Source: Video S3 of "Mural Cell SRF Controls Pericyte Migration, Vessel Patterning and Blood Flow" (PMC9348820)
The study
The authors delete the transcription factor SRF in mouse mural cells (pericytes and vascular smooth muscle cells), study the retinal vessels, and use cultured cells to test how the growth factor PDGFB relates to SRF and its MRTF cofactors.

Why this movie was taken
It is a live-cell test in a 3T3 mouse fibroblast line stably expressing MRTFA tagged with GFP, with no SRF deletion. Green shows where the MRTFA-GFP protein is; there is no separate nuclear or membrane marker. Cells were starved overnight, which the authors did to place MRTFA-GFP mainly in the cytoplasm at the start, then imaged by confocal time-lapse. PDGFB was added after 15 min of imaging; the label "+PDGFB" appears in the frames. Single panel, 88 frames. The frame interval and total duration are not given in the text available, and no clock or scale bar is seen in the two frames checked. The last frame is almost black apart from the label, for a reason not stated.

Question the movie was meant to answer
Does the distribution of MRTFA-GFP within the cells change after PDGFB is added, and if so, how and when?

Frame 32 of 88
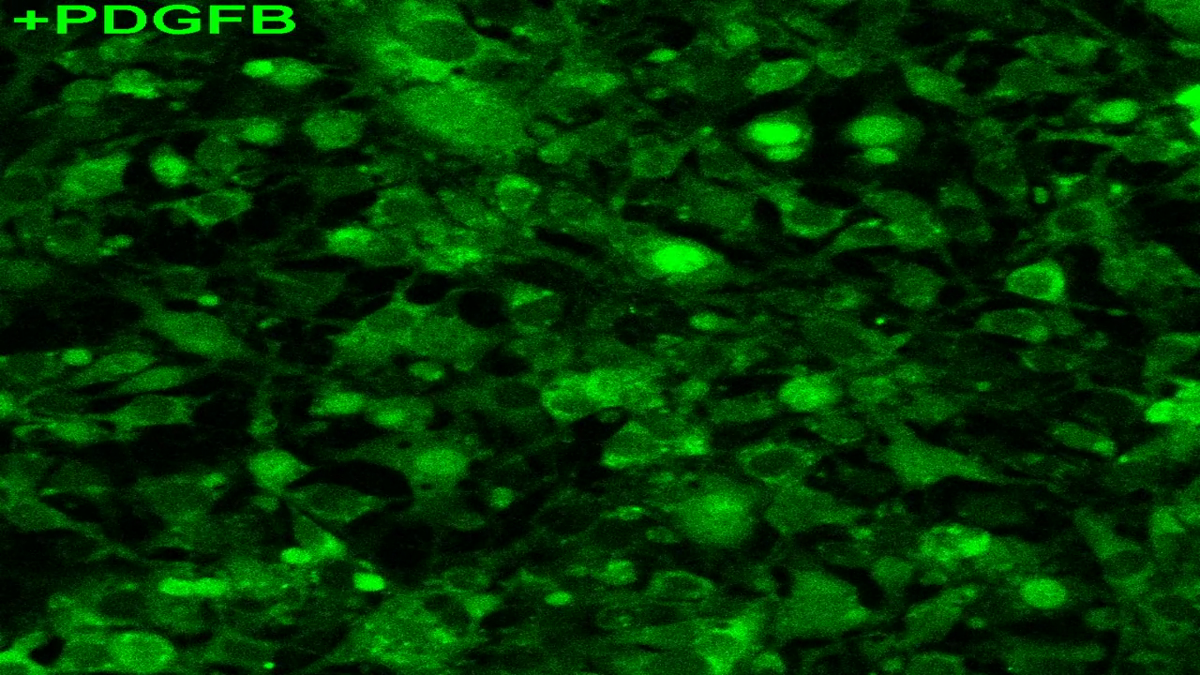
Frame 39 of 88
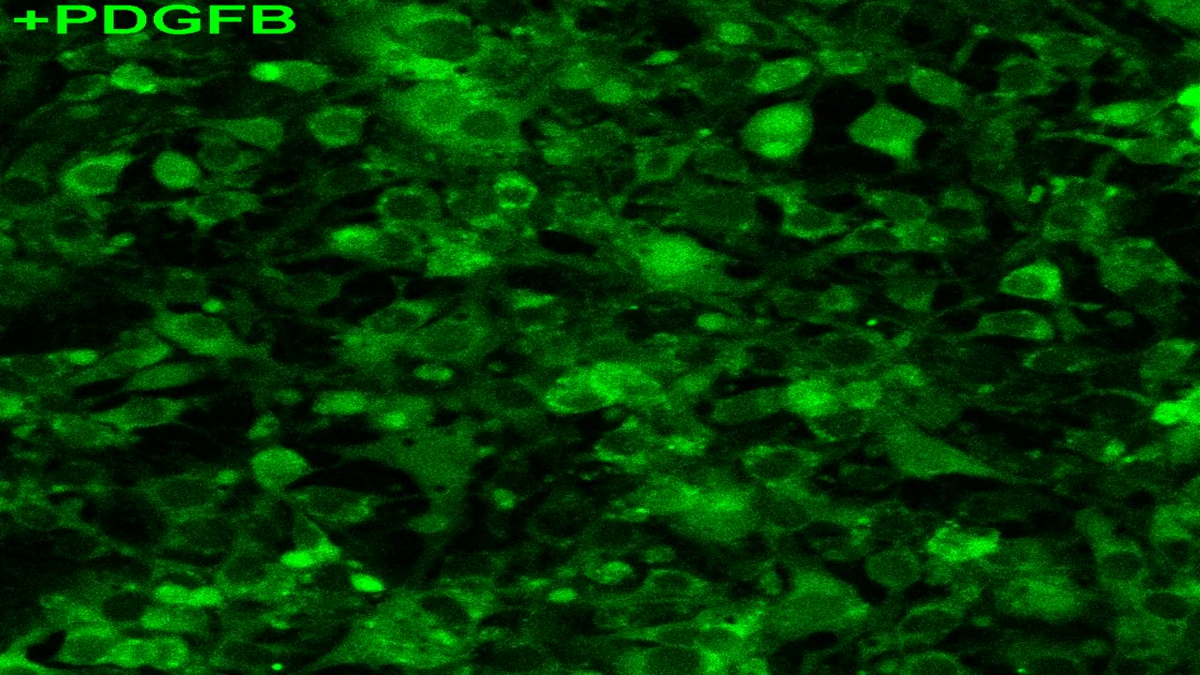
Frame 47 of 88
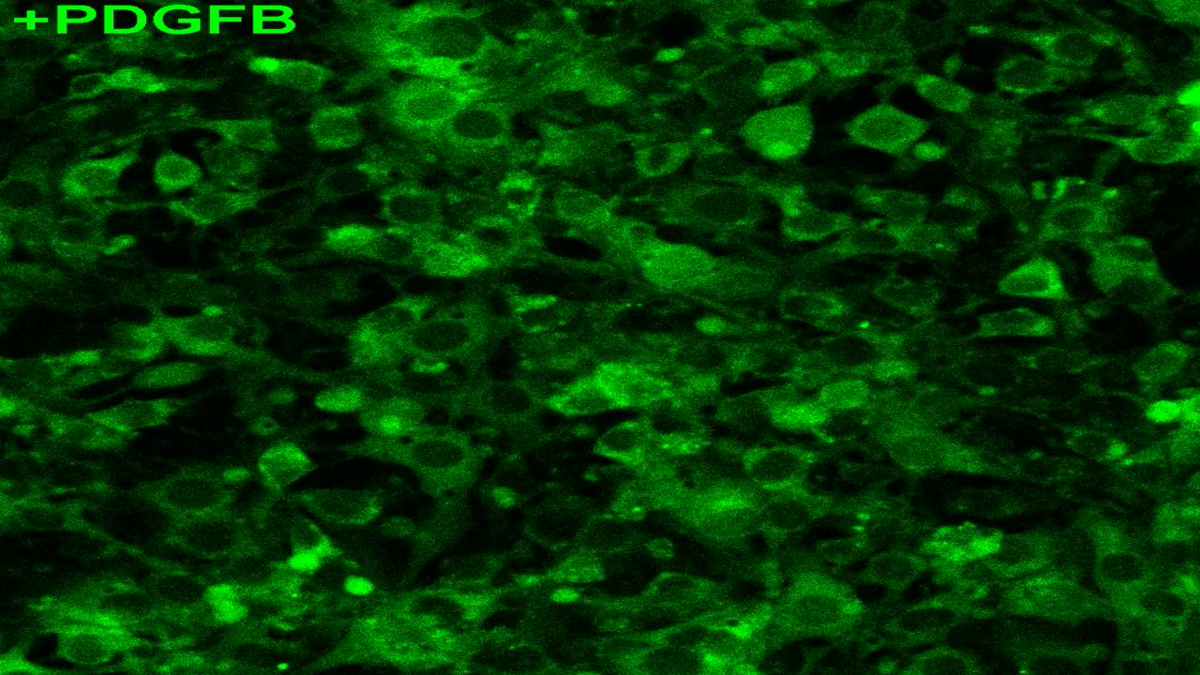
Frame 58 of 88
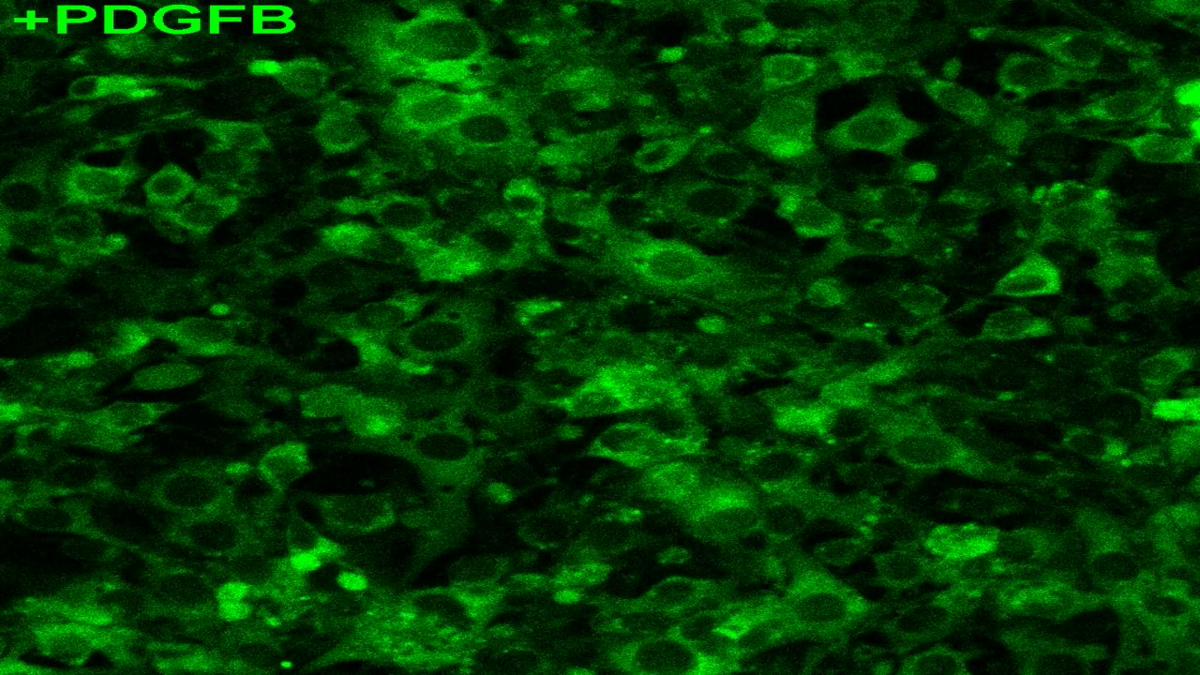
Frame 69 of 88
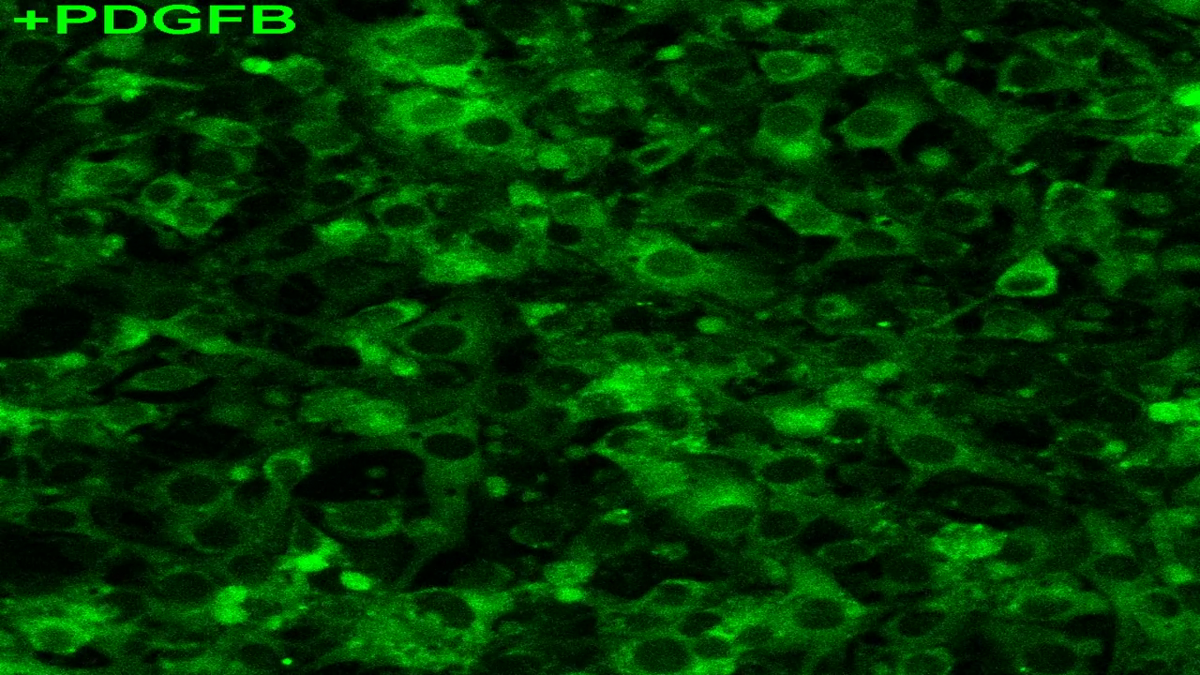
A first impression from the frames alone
Cell retraction outlasts nuclear MRTFA, then the cells re-spread. In the baseline, cytoplasm of the upper pair merges with its neighbours. By frames 35-40 the refilled right cell is a small, diamond-shaped body with concave sides and thin tethers, standing in a dark gap. Because MRTFA-GFP has already returned to the cytoplasm, emptied cytoplasm alone does not explain the gap. The cell stays angular to about frame 60, when its nucleus is already darker than the cytoplasm, and spreads again by about frames 70-87. If the retracted shape reflects high actomyosin tension, MRTFA is leaving the nucleus while the cytoskeleton is still contracted. A simple rule that more F-actin means nuclear MRTFA would then be insufficient, and a brief G-actin change, nuclear actin or phosphorylation could set the timing. Retraction could also reflect Rac-driven adhesion loss, or dim lamellae below detection.

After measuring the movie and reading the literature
Gaps between cells outlast the nuclear MRTFA pulse
In one movie of mouse fibroblasts given the growth factor PDGFB, dark gaps grew near 49 of 122 measured nuclei, and beside 40 of those 49 the gap took longer to fade than the pulse of the signalling protein MRTFA in the nucleus.

The decisive tests are missing: there is no membrane marker, vehicle addition or actin readout, so cause and mechanism are untested. What can be checked is whether dark gaps open between these 3T3 fibroblasts after PDGFB, and whether they outlast the nuclear pulse of MRTFA that the paper plots.

They do. The two bright upper cells begin merged with their neighbours, dim as their nuclei fill, and by frames 33-38 stand in black spaces with concave edges and thin tethers. The right cell is angular to about frame 66 and spreads after 70, leaving small gaps.

Clear gaps grew near 49 of 122 nuclei; beside 40 of those 49 the gap half-closed later than nuclear MRTFA half-fell, and beside 9 it did not. These sites overlap and come from one movie. Without any gap selection, very dark area rises from 0.6% to 4.2% and ends at 1.9%, lagging nuclear MRTFA by about 4 frames on the way up and 20 on the way down, at about one minute per frame. Dark area grows in 19 of 24 tiles, but only 10 of those 19 recover by half, so re-spreading is partial.

Drained cytoplasm explains the first minutes but not the rest: from frames 24 to 35 future gaps keep darkening while cytoplasm around nuclei refills. Focus and drift fit poorly, because the image jump is at frame 16 and dark area is near baseline at 17. Thinning or rounding out of the optical plane remains possible, as does a response to handling.

Several results weaken the first reader's account. In the named cell, nuclear signal is still about twice baseline at frame 61, and the fixed nucleus/ring ratio stays above 1 to about 71, although by eye the nucleus is darker from about 50. Gap growth does not scale with nuclear MRTFA (r=0.14). Places dark before PDGFB also brighten, so some closure is ordinary movement. Control pericytes in Video S2 lose dark area after PDGFB, and REF52 fibroblasts protrude under PDGF.

High tension is not shown; slow re-spreading gives the same lag. The accepted rule links MRTFA to free G-actin, not outline, so it is not contradicted. Stretched myoblasts already show a brief nuclear MRTF-A pulse without a measurable ventral fibre change at 10% strain.

The source passages and Fig 3 report only the nuclear pulse, and the stills skip 30-40 minutes. Verdict: a real lag in this one movie, most likely partial retraction, of modest interest.

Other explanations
1. Emptied cytoplasm alone. For: explains dimming at frames 18-24. Against: gaps darken further while perinuclear cytoplasm refills. About 10% as whole explanation.
2. Thinning, or rounding out of the confocal plane, without footprint loss. For: single plane, no membrane marker. Against: sharp concave edges and tethers. About 20%.
3. Mechanical, thermal or osmotic effect of addition. For: image shift at frame 16, no vehicle. Against: gradual rise over about 15 min, which does not exclude a slow response. About 30% as trigger.
4. Focus shift. Against: dark area near baseline at 16-17, slow rise, partial recovery. About 5%.
5. Ordinary movement as the cause of gap filling. For: pixels dark at frame 8 brighten from 8 to 26 by the end. It likely adds to late closure.
6. Rac-driven adhesion loss versus Rho-driven contraction: not separable.
7. Slow passive re-spreading after brief contraction: compatible with the lag and the simplest reading of why shape outlasts MRTFA.

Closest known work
Nearest: PMC6438519 (opened, passages): C2C12 MRTF-A-GFP after stretch; a minutes-long nuclear pulse tracks a brief actin cap while ventral stress fibres do not measurably change at 10% strain. Same: MRTFA location separates from another part of the cytoskeleton. Differs: stimulus, cell type, no retraction lag. Left as new: the timing of gaps against the nuclear pulse under PDGFB in 3T3 cells.
PMC4766498 (opened, passages): REF52 fibroblasts; PDGF gives protrusion with RhoA inhibition, washout gives retraction with retraction fibres. Same: PDGF changes cell edges within minutes. Differs: opposite sign while PDGF is present, no MRTFA. This speaks against PDGF itself driving retraction.
PMC9348820 (source, opened): same MRTFA pulse; no cell shape found.
PMC4963197 (opened, one passage): serum keeps MRTF-A nuclear 6-8 h; abstract: nuclear actin and phosphorylation control location. No cell shape seen.
PMC6035388 (opened, passages): YAP1 nuclear level rises with cell stretching. Different protein.
PMC7552779 (opened, passages): corneal fibroblasts in PDGF extend and retract processes in 3D fibrin, with larger cell area.
PMC5566449 (opened; no useful match): PDGF-BB enhances collagen gel contraction.

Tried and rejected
Right-cell area by threshold: it merges with neighbours in most frames, so no clean area curve. Kymographs: the upper gap appears at about frame 18 with the dimming and its edges move little until about 60, so they cannot show retraction at onset. Fixed nuclear ROIs drift off moving cells late, and one 'nucleus' near the pair is a moving bright body. Gap growth does not correlate with nuclear MRTFA amplitude (r=0.14), absolute peak (0.08) or brightness (-0.13): no cell-by-cell link. A second criterion gave 55 of 122 nuclei with gap growth. Pixels dark at frame 8 brighten from 8 to 26. Video S2 as replicate: wrong cell, dye and time step, and opposite sign in controls. Nine literature searches showed no report of PDGF retraction timed against MRTFA; the search covers open titles and abstracts only.

